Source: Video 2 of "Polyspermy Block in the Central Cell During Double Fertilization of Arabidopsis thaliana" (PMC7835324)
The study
In flowering plants a pollen tube delivers two sperm cells between two female gametes, the egg cell and the central cell. The authors aim a femtosecond pulse laser at the nucleus of one chosen cell inside the ovule, and use live imaging to study how sperm cells are shared between the female gametes.

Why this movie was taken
It is part of the test of the laser method, before sperm arrive. It shows part of the embryo sac in one ovule. Green is H2B-GFP (nuclei); magenta is tdTomato-LTI6b (plasma membrane). The red circle marks the irradiated region, the egg cell nucleus (880 nm laser). The white arrowhead points to the egg cell membrane. Single panel; the first frame is labelled "Before" and the last "130 sec." The methods give 10-s intervals for 130 s, but the file has only 11 frames, so rely on the printed times. Scale bar 20 µm.

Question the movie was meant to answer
What, if anything, changes in the targeted cell and in the cells around it during the first two minutes or so after irradiation?

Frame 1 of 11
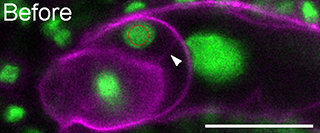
The embryo sac is mature and unfertilized, and all the cells that matter here look intact. The egg cell occupies the compartment around the target: its H2B-GFP-labelled nucleus is round, about 5–6 µm across, and its own membrane is the faint tdTomato-LTI6b line at the authors' arrowhead. That line runs from the neighbouring cell's edge up to the bright dome, about 6 µm from the centre of the target. The dome therefore outlines the egg only above the nucleus; beyond the line it encloses another dark compartment, perhaps part of a synergid. The cell beside the egg, with stronger membrane-marker haze and its own nucleus, is probably a synergid, the type that attracts and receives the pollen tube. Beyond the dome, the central cell holds a much larger nucleus, about 10 µm; in Arabidopsis this forms by fusion of two polar nuclei. The small outlying nuclei belong to maternal ovule tissue.

Normally, two sperm are released between egg and central cell, and one fuses with each to start embryo and endosperm. The boundary between these two cells is known to lack an ordinary wall and to be discontinuous in places (PMC11828830), which leaves membranes accessible for fusion, so the egg's shape here probably depends largely on the turgor balance with its neighbours.

Femtosecond pulses at 880 nm should deposit energy by multiphoton absorption mainly at the focus. The test is whether damage to the egg nucleus stays nuclear or also collapses the egg, and whether its neighbours are spared.

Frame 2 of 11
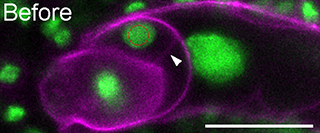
The embryo sac is still at rest before irradiation, as the "Before" label confirms, and none of its cells visibly changes. The egg cell's own membrane, the faint tdTomato-LTI6b line at the arrowhead, stays in place to within a few hundredths of a micrometre, and so does the brighter dome, so the egg is holding its volume and the pressure balance with its neighbours is probably steady. H2B-GFP stays confined to a round egg nucleus at the same brightness. The central cell nucleus remains large and close against the dome, and the probable synergid keeps its outline and nucleus. The slight differences at the edge of the central cell nucleus are no larger than scan noise.

This second baseline matters because it shows that ordinary imaging, over this short interval, neither deforms the egg nor noticeably bleaches its histone marker. A sudden loss of nuclear signal or an inward jump of the egg membrane after the pulse would therefore be hard to blame on routine scanning.

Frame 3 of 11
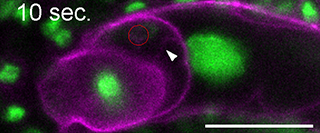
The egg cell has lost its nuclear signal and begun to shrink: by the printed 10 s its own membrane, the faint tdTomato-LTI6b line, has jumped about 1.3 µm toward the irradiated nucleus, and the authors' arrowhead follows it. Maternal nuclei do not move, so this is a real retreat of the egg and not drift. The dark compartment outside the line gains the space. Rapid loss of water and turgor through a damaged membrane is the likeliest cause, though pressure is not measured.

H2B-GFP falls by nearly 90% within the target, leaving a faint arc outlining a smaller nucleus, strongest on the side toward the central cell. The synergid and central cell nuclei stay bright, within 10% of their earlier level, so neither routine bleaching nor a general focus shift explains the loss. H2B normally binds chromatin tightly and no glow fills the egg cytoplasm, so GFP was probably destroyed or bleached in place, perhaps with chromatin damage. Dark GFP alone does not prove that the nucleus has burst or the egg has died.

The dome stays continuous. It lifts by about 0.3 µm above the egg and dents by about half a micrometre beside the central cell nucleus, a small early disturbance of the shared boundaries. The probable synergid hardly changes.

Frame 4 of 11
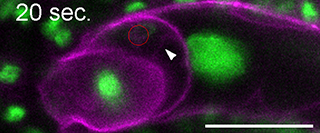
The egg cell keeps shrinking between 10 and 20 s, but more slowly: its tdTomato-LTI6b membrane line retreats by another 0.4 µm or so, to about 1.8 µm from where it stood before the pulse. The line stays continuous from the synergid side to the dome, so the egg is deflating behind a largely intact boundary rather than rupturing. A fast first retreat that slows would fit water leaving until the pressure difference is mostly spent, though this is inferred.

Nuclear H2B-GFP has not recovered. The surviving arc beside the target draws in slightly without spreading, which fits in-place destruction of GFP with a small remnant of chromatin gathering, better than histone release. It cannot show whether the nuclear envelope survived.

The dome hardly moves. Above the egg it stays slightly raised, and its dent beside the central cell nucleus is, if anything, shallower than at 10 s.

The central cell keeps its bright nucleus. The probable synergid's flank facing the egg may begin to push into the yielded space, by a few tenths of a micrometre at most. Visible nuclear damage remains confined to the egg.

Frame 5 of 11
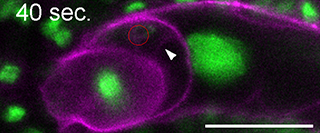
The egg cell's rapid shrinkage has stopped between 20 and 40 s: its tdTomato-LTI6b membrane line stays about 1.6–1.8 µm inside its original position, with no further retreat. The egg has probably lost most of its pressure early and now sits in a slacker state, still bounded by a continuous membrane.

Around it the other cells begin to rearrange. The dome's flank beyond the egg membrane moves outward by about 0.2 µm, and its early dent beside the central cell nucleus largely fills out, while the dome directly above the egg falls back slightly. The probable synergid's flank facing the egg advances by another few tenths of a micrometre. This is what turgid neighbours would do beside a softened egg, although a slow shift of the embryo sac could contribute.

The H2B-GFP remnant contracts from about 3.0 to 2.5 µm² and becomes slightly more intense, so surviving chromatin is probably drawing together. Where the egg meets the embryo sac wall beside the target, tdTomato-LTI6b starts to rise above its level before the pulse.

The synergid and central cell nuclei stay bright, so there is still no visible nuclear damage beyond the egg.

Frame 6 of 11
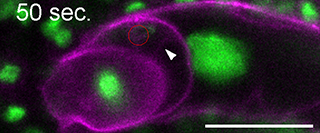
The egg cell pauses between 40 and 50 s: its tdTomato-LTI6b membrane line has not retreated further and, near the dome, lies slightly outward again, by 0.1–0.2 µm. The dome above it does not sink measurably. The egg has neither ruptured nor continued to deflate over these 10 s, so the remaining water loss is slow or is balanced by the membrane's attachments to its neighbours.

The H2B-GFP remnant stays beside the target without spreading into the cytoplasm. Its area is unchanged but its core is somewhat brighter, which is compatible with chromatin continuing to condense, not with return of the nuclear signal.

Two other places change. Where the egg meets the embryo sac wall, next to the target, tdTomato-LTI6b gathers into a small bright spot, perhaps folded or crowded membrane left by the shrinking egg. The probable synergid's flank facing the egg has advanced by nearly a micrometre since before the pulse, so it is probably expanding into the yielded space; its outer end keeps its pointed corner. The synergid and central cell nuclei stay bright, with no sign that nuclear damage has spread.

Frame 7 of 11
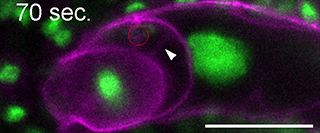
The egg cell resumes a slow retreat between 50 and 70 s: its tdTomato-LTI6b membrane line moves back inward by 0.1–0.2 µm, to about 1.7 µm from its original place, and the dome directly above the egg sinks by about 0.1 µm. The dome's flank beyond the egg membrane does not sink; it is stable or moves slightly outward. Egg and neighbouring compartment thus behave in opposite ways on either side of the egg membrane, as expected if the egg is losing volume while the turgid cells beside it hold theirs. A small focal change could exaggerate shifts this slight.

The bright tdTomato-LTI6b spot where the egg meets the embryo sac wall intensifies, although other membranes in the field are slowly dimming, so membrane is probably still crowding there.

The probable synergid's flank facing the egg keeps its advanced position and does not draw back. H2B-GFP does not recover at the target, where only the compact remnant persists. The synergid and central cell nuclei stay bright, so the visible nuclear damage is still confined to the egg; the central cell nucleus is displaced slightly away from it.

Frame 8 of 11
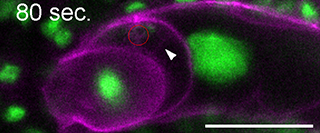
The egg cell barely changes between 70 and 80 s: its tdTomato-LTI6b membrane line stays about 1.7 µm inside its original position, and the dome above the nucleus sinks by less than 0.1 µm. After the large early retreat the shrunken egg is therefore nearly steady, supported by its neighbours and the embryo sac wall. Its boundary remains continuous, so the cell has deflated without bursting, although a small leak cannot be excluded.

The H2B-GFP remnant stays compact and in place beside the target, with a slightly brighter core but no return of signal to the nuclear area.

The probable synergid keeps its bright nucleus and its advanced, rounded flank facing the egg. The dome's flank beyond the egg membrane and the central cell nucleus continue a very slow movement away from the egg, of less than 0.1 µm here. The tdTomato-LTI6b spot at the egg's junction with the embryo sac wall brightens a little more. Visible nuclear damage remains confined to the egg.

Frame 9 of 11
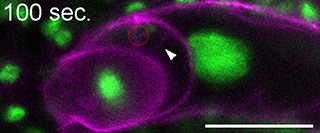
The egg cell keeps shrinking slowly between 80 and 100 s: its tdTomato-LTI6b membrane line edges inward by about 0.1 µm, and the dome directly above it drops by nearly 0.2 µm, passing below its position before the pulse. Beyond the egg membrane the dome's flank moves the other way, outward by about 0.1 µm. The two parts pivot near where the egg membrane meets the dome, so this is not simply whole-ovule drift, and the surrounding maternal nuclei hold their positions; a small focal change is not excluded. Continued loss of egg volume, with neighbours taking up the space, remains the likeliest reading.

The synergid's flank facing the egg is full and rounded, about a micrometre further into the egg's former space than before the pulse, as expected of a turgid cell beside a soft one. The central cell nucleus shifts slightly further from the egg.

The H2B-GFP remnant remains compact, with no recovery or spread. The synergid and central cell nuclei stay bright, so 100 s after the pulse visible nuclear damage is still limited to the egg.

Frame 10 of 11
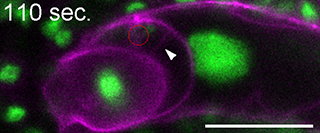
The egg cell is close to steady between 100 and 110 s: its tdTomato-LTI6b membrane line, now nearly 1.9 µm inside its original position, moves by only a few hundredths of a micrometre, and the dome above it sinks by less than 0.1 µm. Such small steps fit a slow loss of volume following the early collapse, though slow focal drift could add to them. The membrane line is unusually clear here and still reaches from the synergid side to the dome, so the egg boundary has retreated as a continuous sheet.

The egg's H2B-GFP remnant stays compact beside the target, without spread, so nearly two minutes have brought no sign of the nuclear signal being restored. The tdTomato-LTI6b spot at the egg's junction with the embryo sac wall persists at about the same brightness. The probable synergid keeps its advanced flank, and it and the central cell keep bright nuclei, while nearby maternal nuclei vary only slightly, so visible nuclear damage remains confined to the egg.

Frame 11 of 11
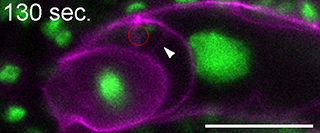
The egg cell shrinks a little further between 110 and 130 s: its tdTomato-LTI6b membrane line retreats by about 0.15 µm, to 2.0 µm from its original place, and the authors' arrowhead moves with it. It now lies about 4 µm from the centre of the target, against 6 µm before the pulse. The dome directly above the egg sinks by another 0.3 µm, its largest single step, to about 0.4–0.5 µm below its starting position, while its flank beyond the egg membrane bulges about 0.6 µm outward. Loss of egg volume, with turgid neighbours expanding, would produce both, though focal drift is still possible.

The H2B-GFP remnant is at its brightest and most compact, but its total signal is about the same as at 10 s. Surviving chromatin has therefore probably condensed rather than regained histone marker, and the nuclear area shows no meaningful recovery.

The probable synergid and the central cell keep bright nuclei, each displaced by roughly half a micrometre away from the micropylar end since before the pulse. Visible nuclear damage stays confined to the egg throughout; longer-term survival is untested.

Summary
In a mature embryo sac, the egg and central cell lie together, each awaiting one sperm, beside synergids that attract the pollen tube. Before irradiation, H2B-GFP marked intact nuclei in the egg, the probable synergid and the central cell, and the egg's own membrane was a faint tdTomato-LTI6b line at the arrowhead, inside the brighter dome. By 10 s the egg nucleus had lost nearly 90% of its signal at the target, probably because GFP was destroyed in place. The faint remnant neither spread nor regained total signal, but gathered into a compact body by 130 s. In the same 10 s the egg membrane retreated about 1.3 µm toward the nucleus, reaching 1.8 µm at 20 s. It then paused and crept to 2.0 µm by 130 s. The line stayed continuous, so the egg deflated without visibly bursting. Meanwhile the dome above the egg, after a brief 0.3 µm rise, sank to about 0.4–0.5 µm below its start, its flank beyond the egg membrane bulged about 0.6 µm outward, and the synergid's flank advanced about 1 µm into the egg's space. Rapid loss of egg water and turgor would explain this, but pressure was not measured.

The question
The movie answers largely. It shows rapid, selective loss of H2B-GFP from the targeted egg nucleus (frame 1 against frame 3, persisting through frame 11) and prompt shrinkage of the egg, seen in its own membrane (frames 2, 3, 4 and 11) while maternal nuclei stay put. The synergid and central cell nuclei stay bright, within about 10%, so visible nuclear damage is confined to the target. The neighbours change shape and position slightly (frames 5, 9 and 11), which could be a mechanical response, slow drift of the embryo sac or a focal change. A second irradiated ovule, in Supplementary Video 1, also loses its egg H2B-GFP at once and its egg boundary retreats by roughly 1–1.5 µm, mostly after 50 s, so shrinkage recurs but its timing varies. Without an unirradiated or off-target control, these movies cannot establish egg death, neighbour viability or any effect on fertilization.

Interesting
First, the probable synergid's flank advances about 1 µm toward the egg and its nucleus shifts about half a micrometre the same way as the central cell nucleus and dome flank. Turgid neighbours may be expanding beside a soft egg. Confidence is moderate for the shift, low for the cause; z-stacks with mock-irradiated controls would test it.

Second, tdTomato-LTI6b brightens where the egg meets the embryo sac wall, just beside the target, by about a third between the baseline and 130 s, with a compact spot from about 50 s, while other membranes dim. This could be folded or crowded membrane from the shrinking egg, or a focal effect. Confidence is high for the brightening, low for the cause; 3D imaging or electron microscopy could distinguish them.

Third, the H2B-GFP remnant shrinks from about 3.6 to 2.5 µm² in the first 40 s and its core later brightens by about half at constant total signal. Surviving chromatin may be condensing as the nucleus collapses. Confidence is moderate; a DNA stain and a nuclear envelope marker would test it.

